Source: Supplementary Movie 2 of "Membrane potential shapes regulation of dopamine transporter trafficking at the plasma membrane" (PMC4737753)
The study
The authors ask whether the membrane potential of a cell affects the dopamine transporter (DAT) at its surface. They manipulate the potential of HEK cells and cultured neurons and image tagged DAT.

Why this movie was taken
It is the test in neurons. Primary cultures of ventral midbrain from newborn (0-2 day) C57Bl/6J mice were transfected with TagRFP-T-DAT (RFP-DAT) and imaged live at 37 °C by TIRF microscopy, 7-9 days in vitro. TIRF excites only a layer about 70 nm deep next to the glass, so the grey-level signal reports RFP-DAT at or very near the basal membrane. The field shows the soma of an expressing neuron; no structure is labelled in the frames. External solution with 100 mM KCl, which depolarizes the cell, is puffed from a pipette about 20 µm from the cell body; the movie covers the time before and during application. The start of application is not marked. Single panel, 35 frames, time-compressed; images were stored every 5-10 s (exact interval for this movie not given). No clock or scale bar.

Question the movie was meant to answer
Does the RFP-DAT signal at the basal surface of the neuron change when KCl is applied, and if so how, where and when?

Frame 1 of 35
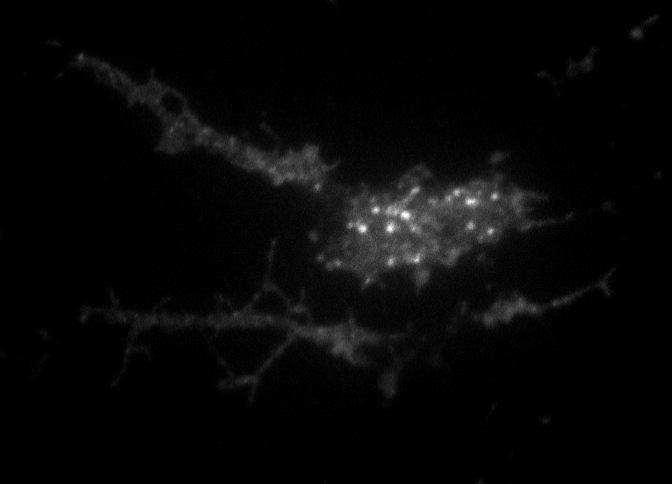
The neuron holds RFP-DAT in two pools at its underside: a diffuse one, dim and fairly even across the footprint of the soma and along the neurites, and a punctate one, about twenty bright spots crowded under the soma and few in the processes. The diffuse signal is probably transporter spread in the plasma membrane. The spots are probably endosomes or other vesicles lying just above it, although clusters within the membrane would look the same here. The soma's ragged edge, with fine protrusions, and the gaps between it and the neurites mark where membrane adheres closely to the glass; membrane arching higher escapes TIRF excitation.

DAT retrieves released dopamine by coupling its uptake to the inward sodium gradient, with chloride co-transported, so its transport is electrogenic and favoured by a negative interior. From other work, DAT also cycles between the surface and endosomes, which sets how much uptake a cell can perform. Raising external potassium collapses the potassium gradient and depolarizes the neuron, opening voltage-gated calcium channels as well. The experiment asks whether this shifts the balance between the pools.

The neuron is presumably at rest now, before KCl, with substantial transporter already at or near its surface. One frame cannot show whether the spots are moving or exchanging.

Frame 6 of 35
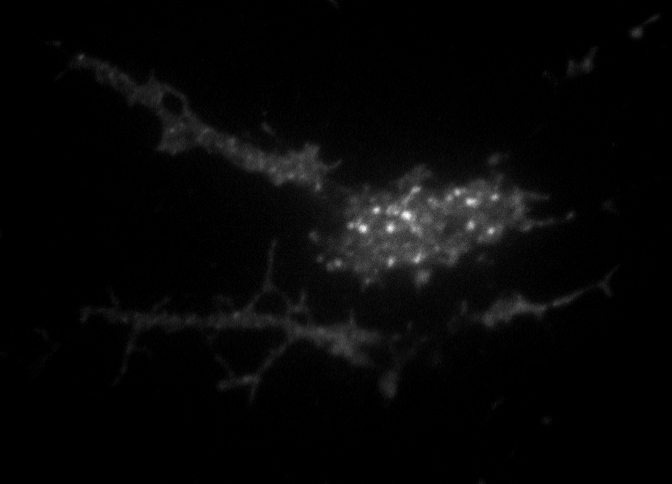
The neuron keeps its basal RFP-DAT almost unchanged, which looks like a resting steady state. The brightest spots under the soma hold their places and roughly their brightness through all five intervals, about 25-50 s at the stated storage rate. This narrows the first note's reading: vesicles carried by motors or diffusing freely should have shifted or left the thin TIRF layer, so these spots are probably tethered endosomes, or clusters or coated pits in the membrane itself. Immobility does not rule out exchange, since single transporters could enter and leave a fixed spot in balance.

The diffuse pool also persists in soma and neurites, so there is no clear net insertion or removal. It looks slightly more mottled between the bright spots under the soma, but the difference is near the frame-to-frame noise, too weak to call a response. Either KCl has not yet reached the cell or its effect is still too small to see.

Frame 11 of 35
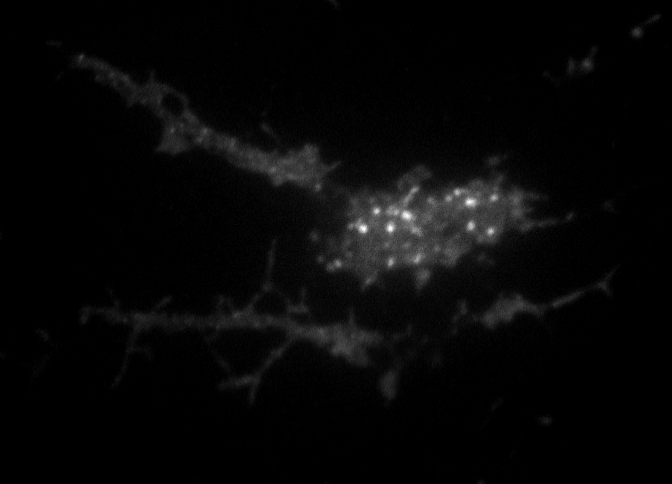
The neuron still holds its RFP-DAT near a steady state, with no clear response to KCl. The brightest spots under the soma keep their positions and most of their brightness, doubling the observed immobility to about 50-100 s at the stated storage rate. That strengthens the case for anchored structures over freely moving vesicles, though it still does not separate tethered endosomes from membrane clusters.

The diffuse pool between the spots is no smoother or rougher than at the start, so the slight mottling mentioned earlier was noise. Its total under the soma is within a few per cent of frame 1, and the two long neurites hold level too, so insertion and removal are close to balance in both compartments. A few weaker spots near the soma margins begin to lose signal while the brightest do not, which would fit single endosomes or clusters exchanging their contents at rest. The soma margin and its fine protrusions change only slightly, probably ordinary membrane motion and shifting adhesion.

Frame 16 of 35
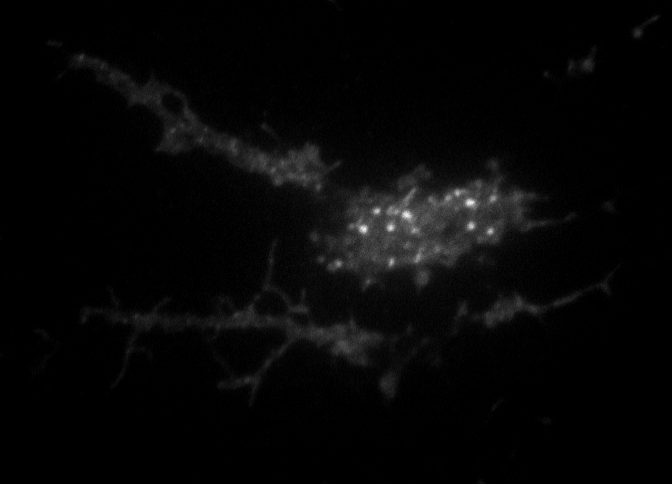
The neuron still shows no abrupt redistribution of RFP-DAT, only a slow decline shared by soma and neurites. The soma loses about 10% over these five intervals and the neurites 6-12%, and the ratio of soma to long neurites stays within a few per cent of its starting value. A loss this even points to photobleaching before any local retrieval of transporter. The brightest spots under the soma keep their places for another 25-50 s, now roughly 75-150 s in all, which further supports anchored structures. No new population of spots appears, as might be expected if diffuse transporter were being gathered into endosomes.

Not every structure is stable, though. The short rod-like one beside the central spot has dimmed steadily and is now about half as bright as at the start, while bright spots elsewhere under the soma hold. It could be a tubular endosome emptying or a membrane fold leaving the glass; either would be ordinary turnover. Fine protrusions at the soma margin shift a little as well, which fits membrane changing its distance from the glass better than a cell-wide effect of depolarization on DAT.

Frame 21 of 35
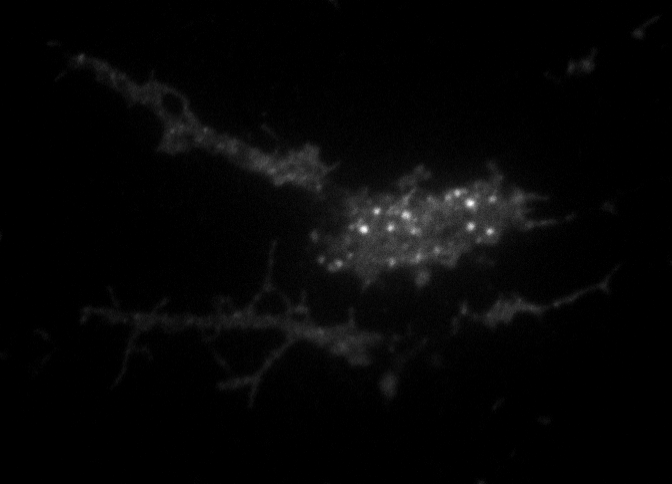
The neuron keeps most of its spots in place, but selective fading now reaches more of them. A spot on the margin facing the neighbouring process loses about a third of its RFP-DAT signal, the bright spot near the middle of the soma loses about an eighth, and the rod-like structure beside it falls to less than half its value at the start of the interval. The brightest spots toward both ends of the soma hold or brighten slightly. Bleaching or a shared change of focus should have dimmed them all, so the fading structures are probably losing transporter or lifting slightly out of the TIRF layer.

The diffuse pool under the soma dims by only about 4%, no faster than before, and the ratio of soma to long neurites has not changed since the first frame. Through about 100-200 s, then, the soma has lost no more signal than its neurites, and no new bright spots suggest transporter being gathered inward. Selective dimming of a few spots fits ordinary turnover; there is no sign yet of a response across the soma.

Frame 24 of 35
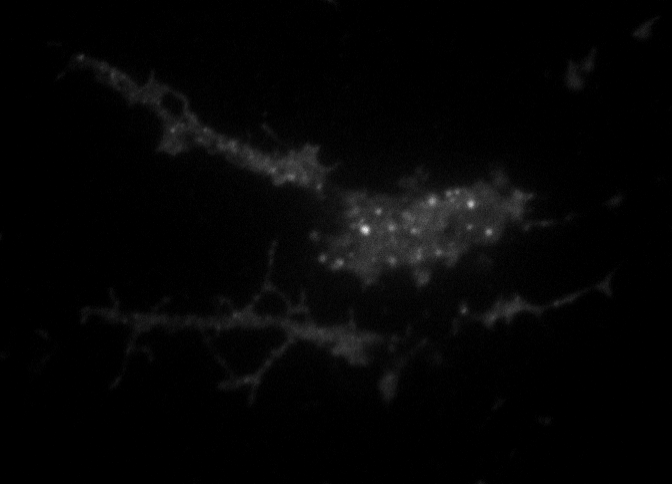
The neuron abruptly loses RFP-DAT signal from the underside of its soma. In three frames, 15-30 s at the stated storage rate, the soma falls by about 21% and the diffuse pool between its spots by about 17%, after a drift of under 1% per frame until now. The two long neurites stay level over the same frames, so bleaching, lamp or a field-wide focus change cannot explain it; the short process segment nearest the soma falls by about 13%. In the first of these intervals thin fragments of process well away from the soma also splay into new shapes, probably because fluid from the pipette disturbed them. I therefore take this as the likely arrival of KCl, although its onset is unmarked.

The spots fall with the diffuse pool, at different speeds. The one near the middle of the soma fades step by step to a quarter, one toward the far end to about a third, and a small one by the margin nearly vanishes, while the brightest loses about a tenth. Near the margin one spot emerges and doubles. The fading sites stay in place with no spreading halo. Rapid retrieval of surface DAT together with vesicles moving deeper would produce this, but so would the soma membrane lifting off the glass in patches. Uniform lifting is unlikely, since it should have dimmed every spot alike.

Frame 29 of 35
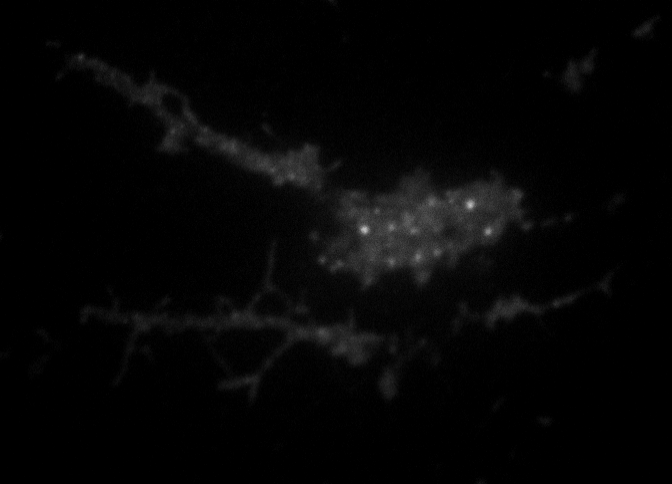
The soma's rapid loss stops, and its diffuse RFP-DAT settles at about 70-75% of its starting level. It holds level for four frames, then gains a little in the fifth, when the neurites brighten slightly too, so only part of that gain is likely to be transporter or membrane returning to the glass. The response therefore looks like a step to a new level, completed in 15-30 s, which fits a brief burst of retrieval or a one-time change in membrane height.

The spots go on fading after the diffuse pool has levelled. The one toward the far end and the cluster along the margin facing away from the neighbouring process are almost gone within one or two frames, and a spot in that process fades over three. The newly emerged spot peaks, then within one interval falls back to the level it started from, so it was a transient gain lasting three or four frames: a vesicle visiting the TIRF layer, or a short-lived cluster. The bright spots at either end of the soma remain.

The soma's outline also changes. A lobe on that outer margin, dimmed during the rapid loss, partly fills again and merges with the soma; fine protrusions at the far end withdraw, and a thin process there breaks into beads. The basal membrane is thus shifting its contact with the glass, probably through swelling or cytoskeletal change, and some of the signal change may be height. One long neurite begins to dim, several frames after the soma.

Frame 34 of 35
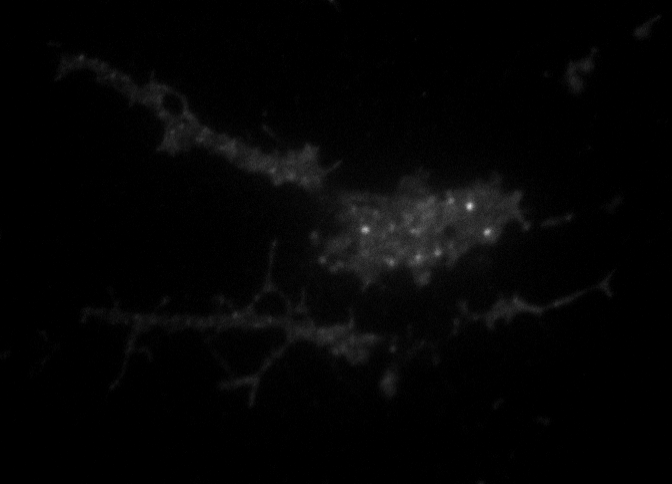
The neuron now dims everywhere at once: the soma, its diffuse pool and both long neurites each lose about 12-14% of their RFP-DAT signal in five intervals. That is about three times the slow drift seen before the soma's drop, and this time soma and neurites fall together. The processes stay as sharp as before, so simple defocus does not account for it. The neurites may be responding later, as KCl spreads from the soma, but a field-wide change in the evanescent illumination would also lower all compartments.

Several bright structures do not share the loss. Two anchored spots toward the far end brighten somewhat while the diffuse signal around them falls, and two on the margin facing the neighbouring process brighten too. Near the opposite margin one spot roughly doubles over two or three frames and stays bright, while a close neighbour fades. A drop in illumination alone should have lowered them all, so some transporter is probably still moving among sites or within the TIRF depth, and a few sites may be gathering it.

Under the soma the diffuse pool is patchier, with darker gaps. Transporter may be leaving the membrane unevenly, but membrane lifting off the glass would look the same.

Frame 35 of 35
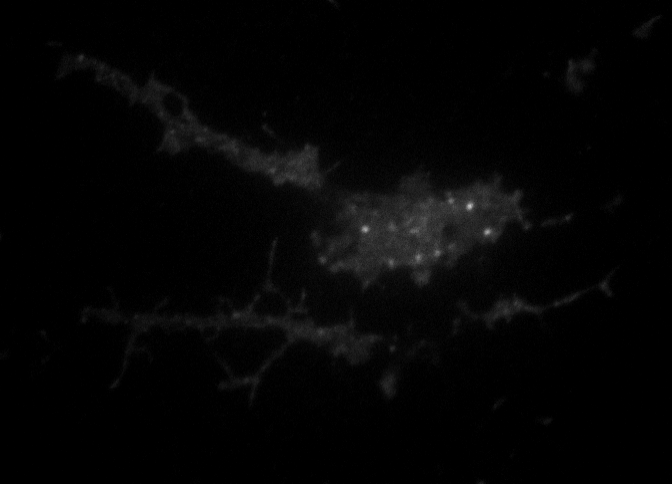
The neuron ends the movie with RFP-DAT still in both pools but much less of it in the TIRF layer. Over this last interval soma and neurites each dim by about 4-5%, so the field-wide decline continues and nothing happens at the soma alone. Three anchored spots remain bright, one near the end beside the thick neurite and two toward the far end, along with a handful of faint ones. One dark gap beside the far-end spots persists, probably membrane arched off the glass or locally poor in DAT.

Against the first frames, the soma keeps about 57% of its signal, its diffuse pool about 63% and the long neurites about 67%. Strong spots under the soma have fallen from about nineteen to seven. The soma's excess loss over the neurites is thus now mainly in the spots, while its diffuse pool, which fell first and abruptly, lies only a few per cent below the neurites in relative terms. Depolarization could have caused this by drawing transporter out of the surface and vesicles away from the membrane, first at the soma and later in the neurites. Slow bleaching takes part of the total, and without a height marker retrieval is not proven.

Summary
The neuron holds RFP-DAT at its underside in two pools: a diffuse one, probably in the plasma membrane, and bright spots under the soma that may be tethered vesicles or membrane clusters. From other work, DAT cycles between surface and endosomes (PMC9943899), and its uptake is strongly reduced by depolarization (PMC8192120), so voltage could act on both uptake and trafficking. At the stated storage rate the movie spans about 170-340 s. Through frame 21 (100-200 s) soma and neurites dim together by under 1% per frame, as bleaching would do, and only a few spots fade selectively. Between frames 21 and 24 the soma abruptly loses about 21% of its signal and its diffuse pool about 17%, while the two long neurites stay level. The diffuse pool then levels off as spots go on fading, and from about frame 28 soma and neurites decline together. At the end the soma keeps about 57% of its starting signal, its diffuse pool 63% and the long neurites 67%; strong spots have fallen from about nineteen to seven.

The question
Yes, the basal RFP-DAT signal falls. The clearest change starts between frames 21 and 22, takes 15-30 s, and is confined to the soma and the process segment beside it, in both diffuse signal and spots. Level, sharp neurites rule out bleaching, lamp or field-wide focus as its cause. Thin fragments of process away from the soma change shape at the same moment, so the puff probably began then, but this is inferred. The later decline includes the neurites and could be a delayed response or a field-wide optical change. Loss of surface DAT with vesicles moving deeper fits the data. The soma membrane lifting off the glass could contribute, although bright spots that survive argue against uniform lifting. There was no return to the starting level. This movie has no bleaching-only control; in the study's movie of a neuron hyperpolarized by light, the somatic signal instead rose by about 9% before declining.

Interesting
Neighbouring spots have different fates: a bright one near the far end of the soma disappears between frames 21 and 25 while two close by persist and later brighten. They could be different structures, such as mobile endosomes and stable clusters. I am confident of the difference, not the identities. Two-colour TIRF with clathrin, Rab5 and Rab11 markers would test it.

The soma responds before its neurites: relative to the long neurites it drops by about a quarter by frame 25, then the gap narrows as they fall too. KCl spreading from a pipette near the soma, or a larger mobile DAT store there, could explain the order. The order is clear, its cause a guess. Puffing KCl at a neurite, with a dye in the pipette and a membrane marker for height, would test it. Beading of a thin process at the far end of the soma need not be due to KCl, since thin processes also bead late in the light-hyperpolarized neuron.

Spots crowd under the soma but are few and faint in the processes from frame 1. This agrees with endogenous DAT, found in recycling endosomes of the somatodendritic midbrain but mostly at the plasma membrane of axons (discussed in PMC10561363), though overexpression could exaggerate it. I am moderately sure of the pattern. Endogenously tagged DAT and surface-selective labelling would test it.

